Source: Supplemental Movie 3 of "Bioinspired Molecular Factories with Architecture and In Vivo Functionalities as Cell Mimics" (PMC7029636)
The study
The authors load human HepG2 liver carcinoma cells with artificial cargoes, then add a vesiculation buffer that makes the plasma membrane bud off as giant plasma membrane vesicles (GPMVs), micrometre-sized compartments with the donor cell's membrane and cytosol. They test whether such vesicles can be equipped with synthetic nanocompartments.

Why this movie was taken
It belongs to the tests with polymersomes, polymer-walled vesicles (PMOXA-PDMS-PMOXA) a little under 200 nm across. Donor HepG2 cells overexpressed Lck-GFP, a membrane protein (green), and were incubated with polymersomes filled with the dye sulforhodamine B (SRB, red) before vesiculation. Red therefore reports SRB; whether it is in spots or diffuse is used to judge whether polymersomes are intact. Live confocal microscopy, a single two-colour panel, in vitro. Scale bar 15 µm. No clock is printed and the frame interval is not given.

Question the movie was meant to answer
Where is the red signal relative to the green-labelled membranes, what form does it take, and does it move over time?

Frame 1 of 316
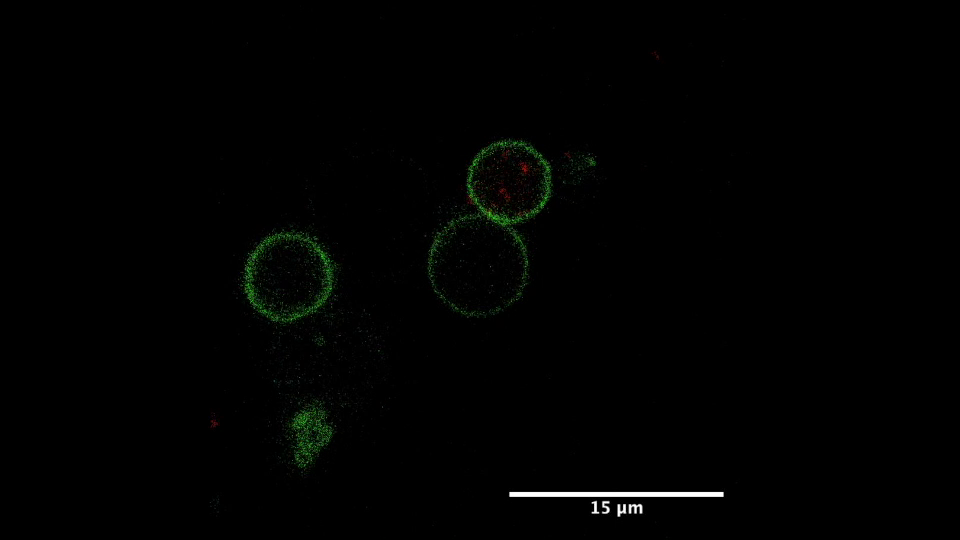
These giant plasma membrane vesicles are cell-free compartments. Vesiculation chemistry loosens the HepG2 plasma membrane from its cortex, and blebs swell and pinch off carrying donor cytosol but, as known from other GPMV work, without the membrane's attachment to an organised cytoskeleton [PMC5751824]. Lck-GFP marks that inherited membrane; Lck is anchored to the inner leaflet by myristate and palmitates on its N-terminus [PMC9763865]. Three vesicles, about 5.5–7 µm across, show thin, round Lck-GFP rims around lumens with little GFP, consistent with sealed, relaxed spheres. Two larger, barely visible outlines lie around them, one below the separate vesicle and one between it and the touching pair, probably vesicles with very little Lck-GFP or mostly out of focus. The irregular GFP-positive patch below and a small fragment beside the pair are probably membrane debris or pieces of cell.

The SRB carriers, polymersomes according to the background, had to be taken up by the donor cell, probably by endocytosis, and then be caught in a budding bleb, so loading should be uneven. Here only one of the three vesicles clearly holds SRB, as several discrete spots inside its rim, with another spot at its edge; its touching neighbour and the separate vesicle look empty in this plane. Isolated SRB spots outside may be free carriers.

Spots suggest that the carriers still retain dye, since leaked SRB should spread through the lumen. Faint SRB speckle between the spots leaves some leakage, or out-of-focus particles, possible. A spot could also be a cluster or an endosome holding several carriers. Later frames will test whether the spots are tethered or wander freely within the membrane boundary.

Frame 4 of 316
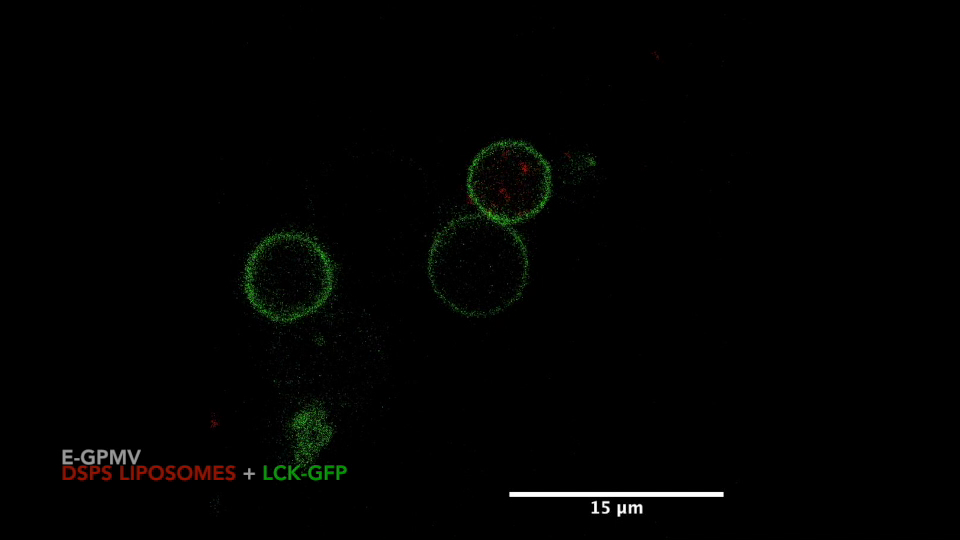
The vesicles show no new behaviour here: the Lck-GFP rims keep their shape, only one vesicle clearly holds SRB, and its spots stay in place. Even the fine speckle repeats from frame to frame, so this is one scan held while a title fades in. The stillness therefore says nothing about whether the cargo is tethered or diffusing.

The title does change the likely identity of the cargo. It names "DSPS liposomes" in an "E-GPMV", whereas the background and my first note call the carriers polymersomes. The spots cannot settle this, since either carrier would be an unresolved spot of dye. But the paper's companion movies carry titles of the same kind, DSPC liposomes on the one numbered before this and PMOXA-PDMS-PMOXA polymersomes on the next two, so the file numbers seem to run one behind the list of legends. These carriers are therefore most probably DSPS liposomes.

DSPS is presumably distearoyl-phosphatidylserine, a saturated lipid that in other work improves liposome uptake by phagocytes as an "eat-me" signal [PMC9754606]. Its saturated chains would probably pack into a stiff, gel-like bilayer that could hold SRB well, but lipases could attack it in a way they cannot attack a polymer wall. With either carrier, the spots still suggest that much of the dye remains compartmentalised.

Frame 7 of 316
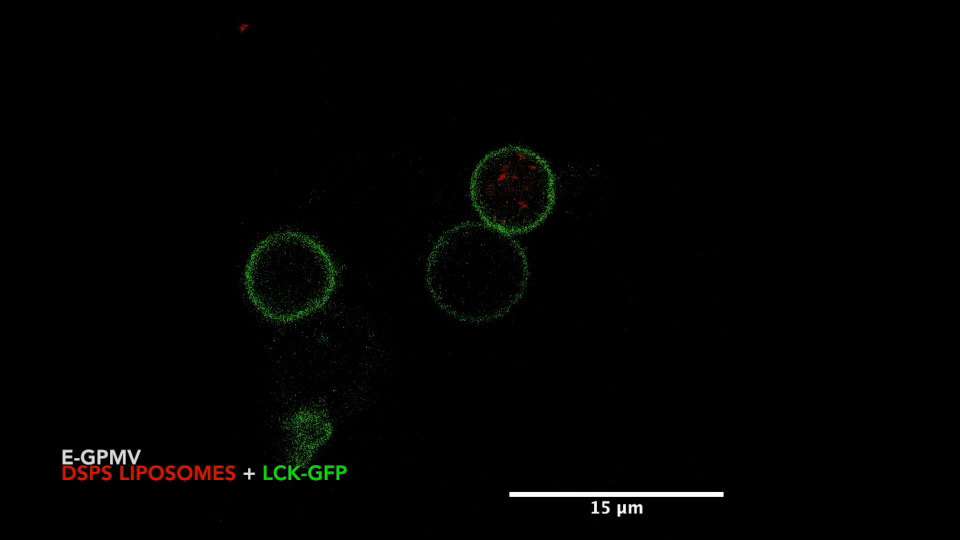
The SRB-carrying particles are mobile inside the loaded vesicle. In the first new scan of this interval its spots have a different arrangement, with several now in the upper half and one lower down, yet all remain within the Lck-GFP rim. Brownian motion is the likely cause: a 200 nm particle in dilute cytosol should wander about a micrometre within a second, and no organised cytoskeleton is expected to hold it. Particles entering or leaving the focal plane, or rotation of the whole vesicle, could also reshuffle the spots, and one step cannot separate these.

The free SRB spots outside have gone and another has appeared far off, as unconfined particles crossing a thin optical section would do. The spot at the rim has also gone, so it was probably not firmly attached. The loaded vesicle itself shifted only about half a micrometre, still touching its neighbour, which remains without clear SRB, so the two lumens show no sign of exchange.

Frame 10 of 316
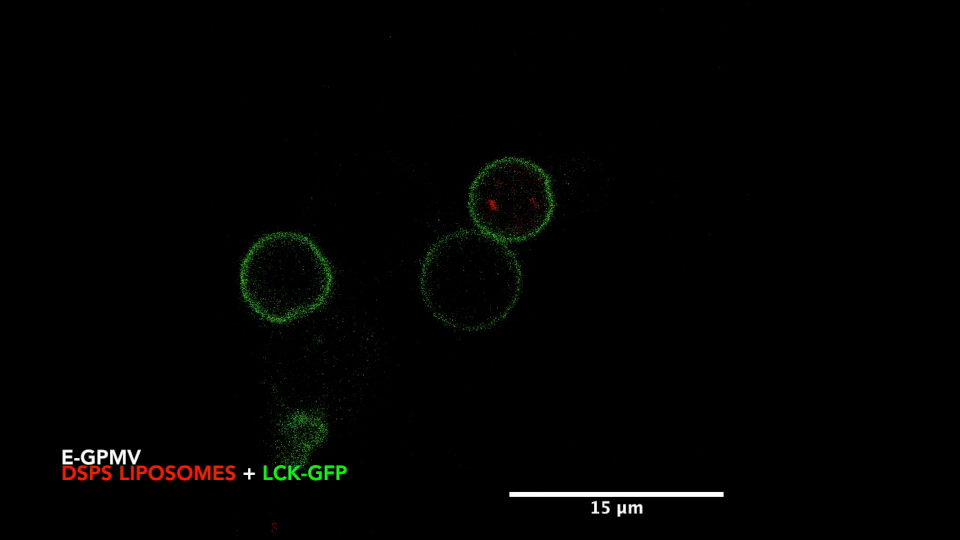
The cargo keeps reshuffling inside the loaded vesicle. The several SRB spots of the last scan are replaced by one bright spot and one fainter one on opposite sides of the lumen, still within the Lck-GFP rim. Turning the earlier pattern in the plane would not give this one, so particles have probably diffused through the optical section, although tumbling of the whole vesicle remains possible. The lost spots have most likely left focus rather than burst, because the speckle between them has not clearly brightened as released dye should make it.

The touching pair moved together by about 0.7 µm and pivoted slightly, so the vesicles probably adhere, yet the neighbour still shows no clear SRB. The separate vesicle and the debris shifted less, suggesting some shared drift plus the pair's own motion. The separate vesicle's rim is now slightly flattened on its lower side, which may be bending of a low-tension membrane without a cortex, or movement during the scan.

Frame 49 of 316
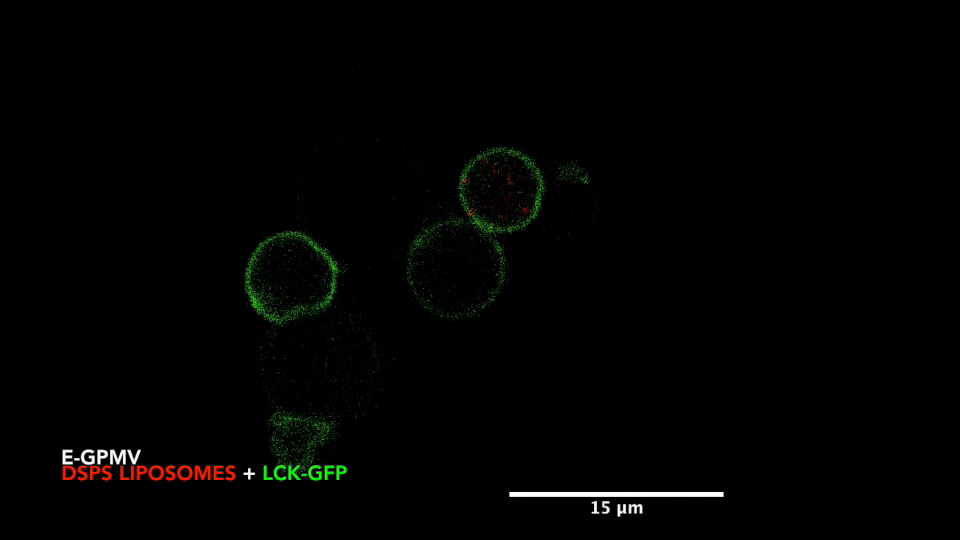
The SRB-carrying particles continue to explore the lumen of the loaded vesicle without leaving it. Their number and spacing in the plane differ at each look, with spots near the centre at some moments and several now close to the Lck-GFP rim. Particles fixed to the membrane should not appear in mid-lumen, so free Brownian motion now looks more likely than tumbling of a vesicle with attached cargo. The speckle between spots does not build up, so there is no sign of progressive dye release, and the adherent neighbour still lacks clear SRB.

That pair wandered back and forth together, ending about 1 µm away while the separate vesicle barely moved, which suggests jostling rather than common drift.

The separate vesicle's lower flattening has deepened step by step into a dent, so scan motion is an unlikely cause. It faces a large, very faint GFP outline, probably a vesicle from a low-expressing donor cell or one mostly out of focus, which may be pressing on the soft, cortex-poor membrane. Its upper flank, facing the other faint outline between it and the pair, flattens over the same scans, so it is probably being shaped by contact on two sides.

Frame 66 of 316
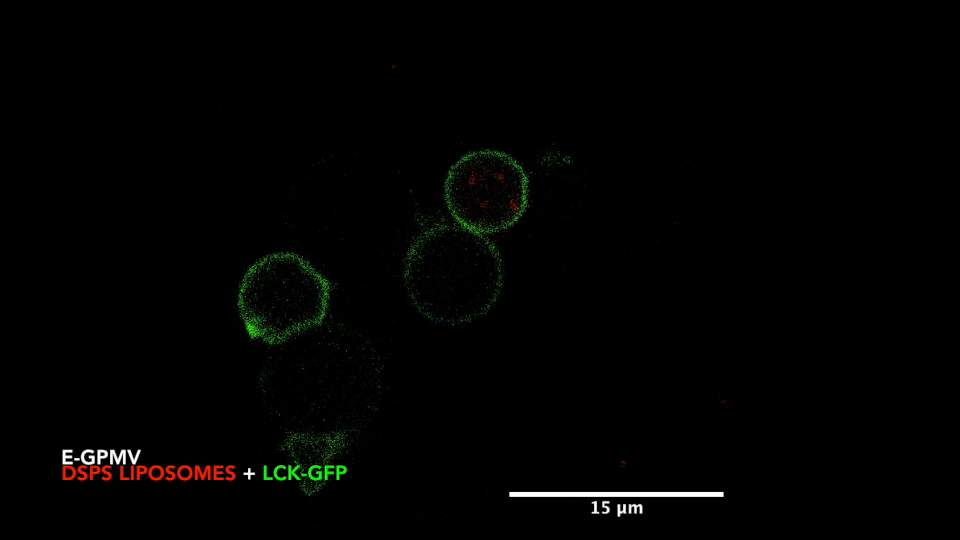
The separate vesicle, the faint large vesicle below it and the GFP-positive patch now behave as one soft, adhering cluster. All three shift in the same direction by about 1.2–1.5 µm, mostly late in the interval, while the loaded pair pivots about its contact, its SRB-carrying member moving roughly 1 µm sideways. The dent keeps facing the faint vesicle during this shift, which strengthens the idea that contact shapes it.

At one edge of that dent, Lck-GFP builds up over successive scans into a bright, slightly protruding spot. This is probably membrane folding or bunching where the bilayer bends sharply, since two layers within one optical spot look brighter. Lck-GFP clustering or a small adhering fragment rotating into focus could look the same.

SRB particles keep rearranging inside the loaded vesicle, now as about four spots, with no lasting rise in speckle. Free particles pass through the surrounding medium, but the adherent neighbour still has no clear SRB: neither outside particles nor its partner's cargo visibly cross its membrane.

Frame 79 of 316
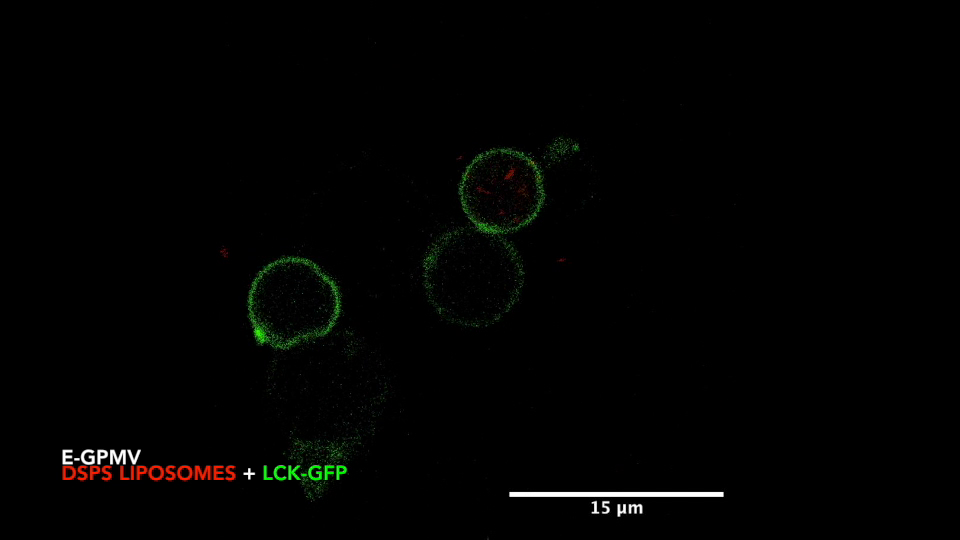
Contact between vesicles still does not transfer cargo. SRB particles drift to the loaded vesicle's lower rim, some overlapping its Lck-GFP near the junction with the neighbour, then appear mid-lumen again. The neighbour stays without clear SRB, so any particles that reached the junction did not visibly cross it, as expected if the vesicles adhere without fusing. The brighter Lck-GFP at the junction is probably two membranes lying together. The neighbour's flank on the separate vesicle's side also becomes thicker in Lck-GFP, facing the faint outline in the gap, which may be a second contact.

Several SRB spots now look like short streaks, most likely particles moving while being scanned; brief clustering is possible. The speckle again shows no lasting rise.

The separate vesicle keeps its lower dent and bright Lck-GFP spot, which is now more compact. Its flattened upper side loses its small corner and eases in the last scan, but does not regain a round arc, so whatever shapes it has at most loosened. The pair slides sideways by just over 1 µm, the separate vesicle by somewhat less.

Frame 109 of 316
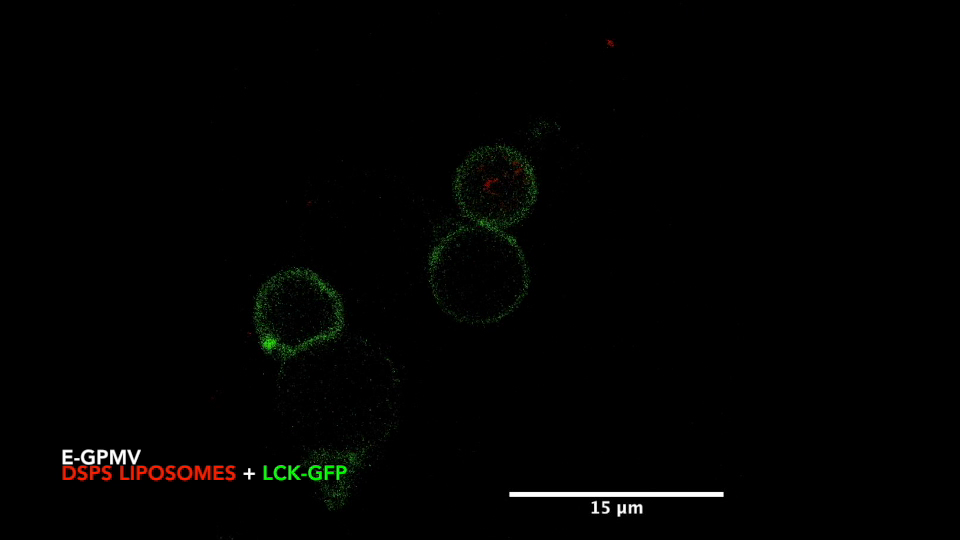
The separate vesicle stays flattened on its upper side rather than settling into a sphere. The flank remains nearly straight in every scan, and its small corner comes back. It faces a barely visible arc of Lck-GFP, probably a second dim vesicle resting against it; a low-tension membrane without a cortex would yield to such contact, whereas free fluctuation should not hold one flank flat for so long. The lower dent still faces the faint large vesicle, and the bright Lck-GFP spot persists beside it, favouring a lasting fold or attached fragment over a passing cluster.

The rims of the separate and loaded vesicles become broader and dimmer late on, while the neighbour's rim hardly changes. Vertical movement or tilting through the optical section probably explains this better than Lck-GFP loss.

SRB particles approach the loaded vesicle's junction, then appear as a bright mid-lumen spot and others near the opposite rim. They stay confined and punctate, and the adherent neighbour still has no clear SRB, despite free particles passing outside.

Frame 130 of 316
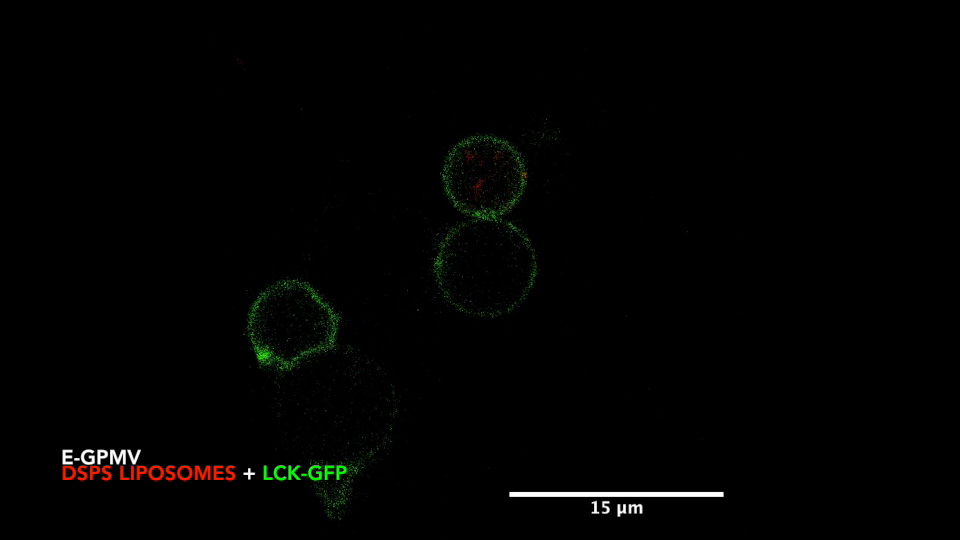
The separate vesicle's flattened upper flank looks like a contact zone. It stays flat while the vesicle drifts about 1 µm, and it faces a large, barely visible Lck-GFP outline filling the gap toward the loaded pair. A second dim vesicle, from a low-expressing cell or mostly out of focus, probably presses or adheres there as the faint one does below, which makes membrane fluctuation alone less likely. The bright Lck-GFP spot persists.

The loaded pair first drifts slightly with that cluster, then swings the other way and rotates by roughly 10° as a unit without separating. This again fits adhesion at the junction, and the neighbour still has no clear SRB. The Lck-GFP thickening on the neighbour's rim swings round with the pair and still faces the dim vesicle, as a membrane patch or a rolling contact would.

Inside the loaded vesicle, SRB particles gather near the junction, spread across mid-lumen, fade almost to speckle, then reappear as distinct spots. Their return favours particles leaving focus rather than bursting. An SRB spot also appears at the outer flank of the rim, but this plane cannot tell whether it lies inside, outside or attached.

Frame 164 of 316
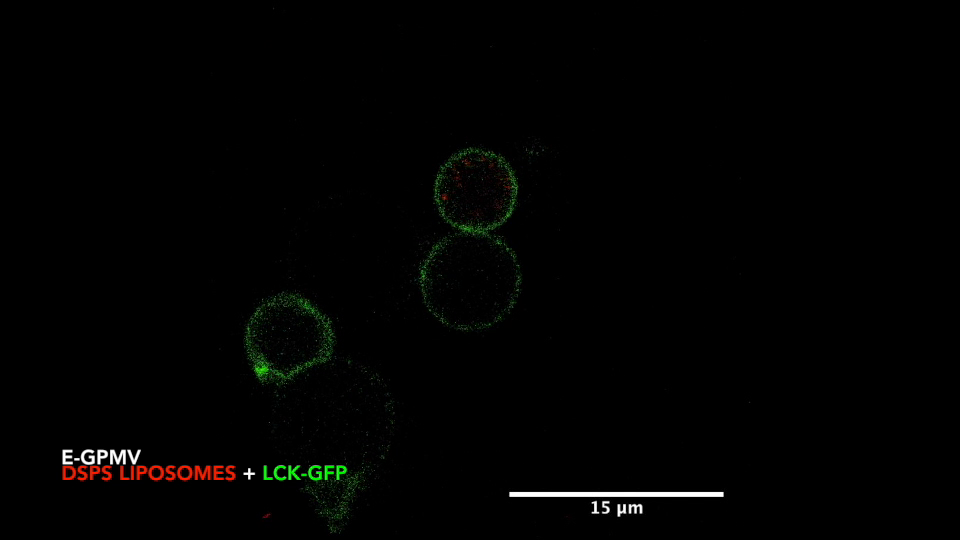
The carriers continue to behave as mobile, mostly intact particles trapped by the GPMV membrane. SRB spots thin to a few, streak across mid-lumen, fade, then return as several bright spots before ending as many small ones, mainly just inside the Lck-GFP rim. That peripheral pattern could mean weak membrane association, but after such reshuffling it is more likely a passing arrangement. Speckle still does not accumulate.

One SRB spot appears just outside the loaded vesicle near the junction and is absent at the next look. Other free particles cross the medium at that time, so a passer-by is likelier than escaped cargo, and the neighbour still has no clear SRB.

The separate vesicle's upper flank stays flattened throughout, facing the dim vesicle in the gap, which favours steady contact there. Its lower dent and bright Lck-GFP spot persist. All structures, including the patch, shift about 1 µm the same way, fastest at the end, suggesting shared flow or stage drift, while the pair adds a smaller sideways movement without separating.

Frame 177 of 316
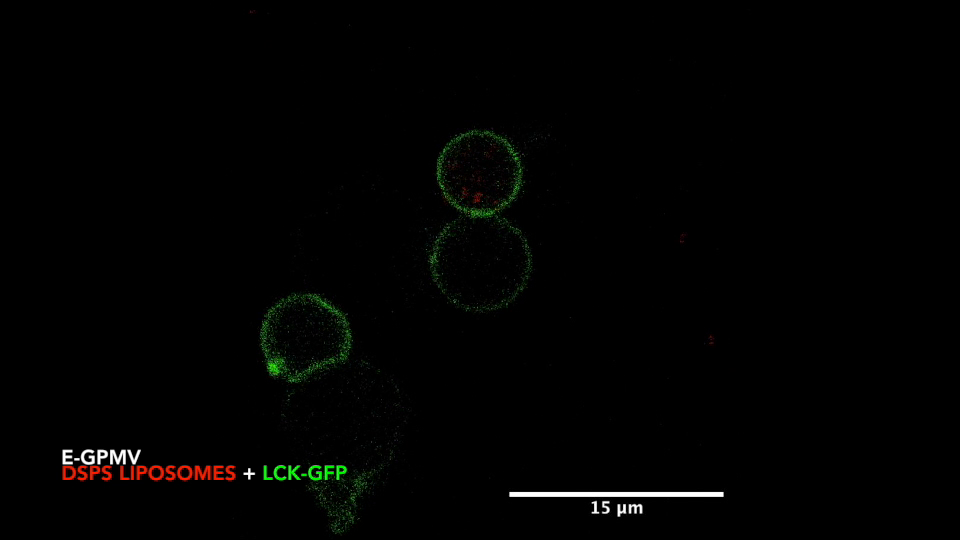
The SRB carriers leave the membrane-side positions they held in the last note, so that ring was a passing arrangement rather than lasting attachment. They appear first as a bright streak along one flank, then as a loose diagonal band reaching toward the junction, then as several spots and a brighter clump in the half nearest the neighbour. The clump is wider than one 200 nm carrier should appear, so it is probably a cluster or particles moving during the scan. Speckle does not build up, and the neighbour still has no clear SRB although carriers again come close to the contact.

The shared drift has ended. The loaded pair reverses and moves about 1.3 µm away from the cluster while pivoting about 5°, still joined. The separate vesicle creeps on by about half a micrometre, then shifts about 1 µm sideways late on, while the patch moves much less. The cluster is therefore flexible, not rigidly bonded. The dent, the flattened upper flank and the bright Lck-GFP spot all survive this shift.

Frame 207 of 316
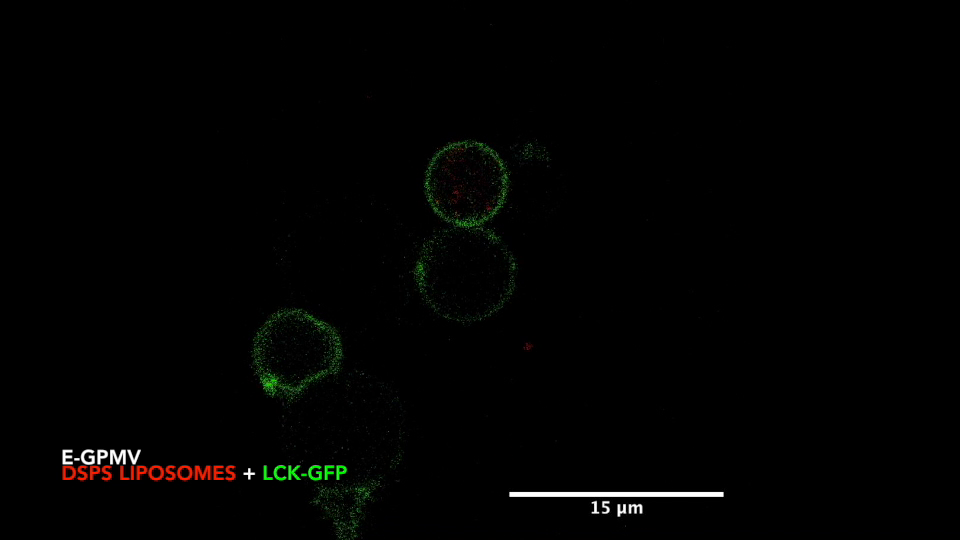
The large, dim vesicle between the pair and the separate vesicle looks like a partner touching both. The separate vesicle's upper flank stays flat, and the centre of the flattening lies a little further round than before, still facing that vesicle's barely visible outline. On the neighbour's facing flank, the Lck-GFP thickening brightens into a compact patch, probably from stacked or folded membrane at a contact, though a fragment or tilt into focus is possible.

All the vesicles shift about 1.2 µm in the same direction, mostly at the end, so shared flow or stage drift is likelier than pulling between them. A GFP-positive fragment beside the loaded vesicle flickers in and ends clearer, probably by entering focus.

Inside the loaded vesicle, SRB carriers move from one flank to mid-lumen and back, form two bright elongated clumps, then scatter into dimmer spots. The clumps' dispersal favours brief encounters or motion during the scan over stable aggregates. The neighbour still has no clear SRB.

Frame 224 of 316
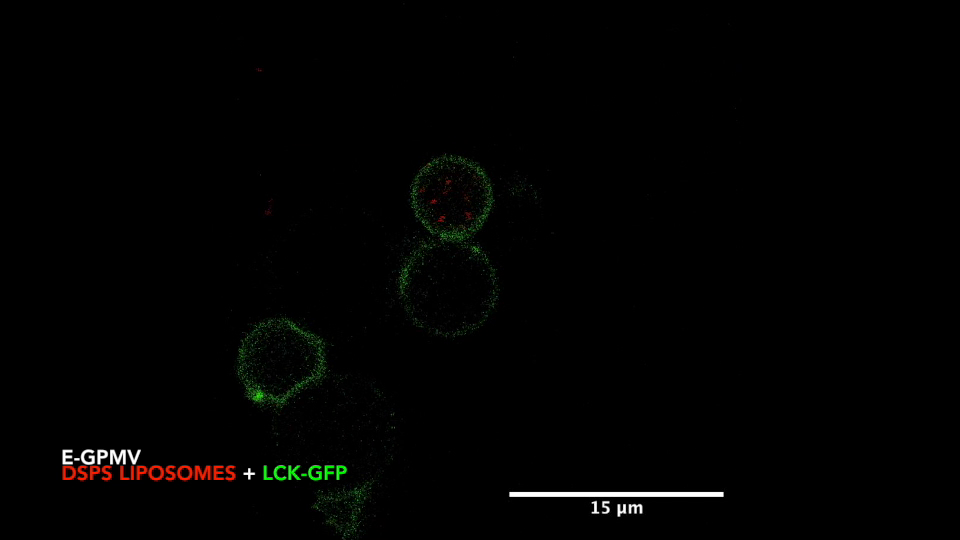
The carriers still behave as separate, dye-retaining particles that diffuse within one sealed lumen. SRB first gathers at the loaded vesicle's flank, partly overlapping its Lck-GFP rim. It then shifts to faint spots near the pole away from the neighbour and near the junction, then to two main mid-lumen spots, and ends as about six well-separated spots. This last scatter again argues against one lasting aggregate, and the speckle does not rise as the spots return. Free particles cross the medium, yet the neighbour still has no clear SRB.

The separate vesicle's upper flank stays flattened, and the neighbour's Lck-GFP patch stays in place on the flank facing the same dim vesicle. Two such lasting marks on either side of it fit a vesicle held in contact with both. The dent below and its bright spot persist.

The pair and separate vesicle drift together by about 1.2–1.5 µm, while the patch hardly moves. That favours flow past a patch that is more firmly held, rather than stage drift.

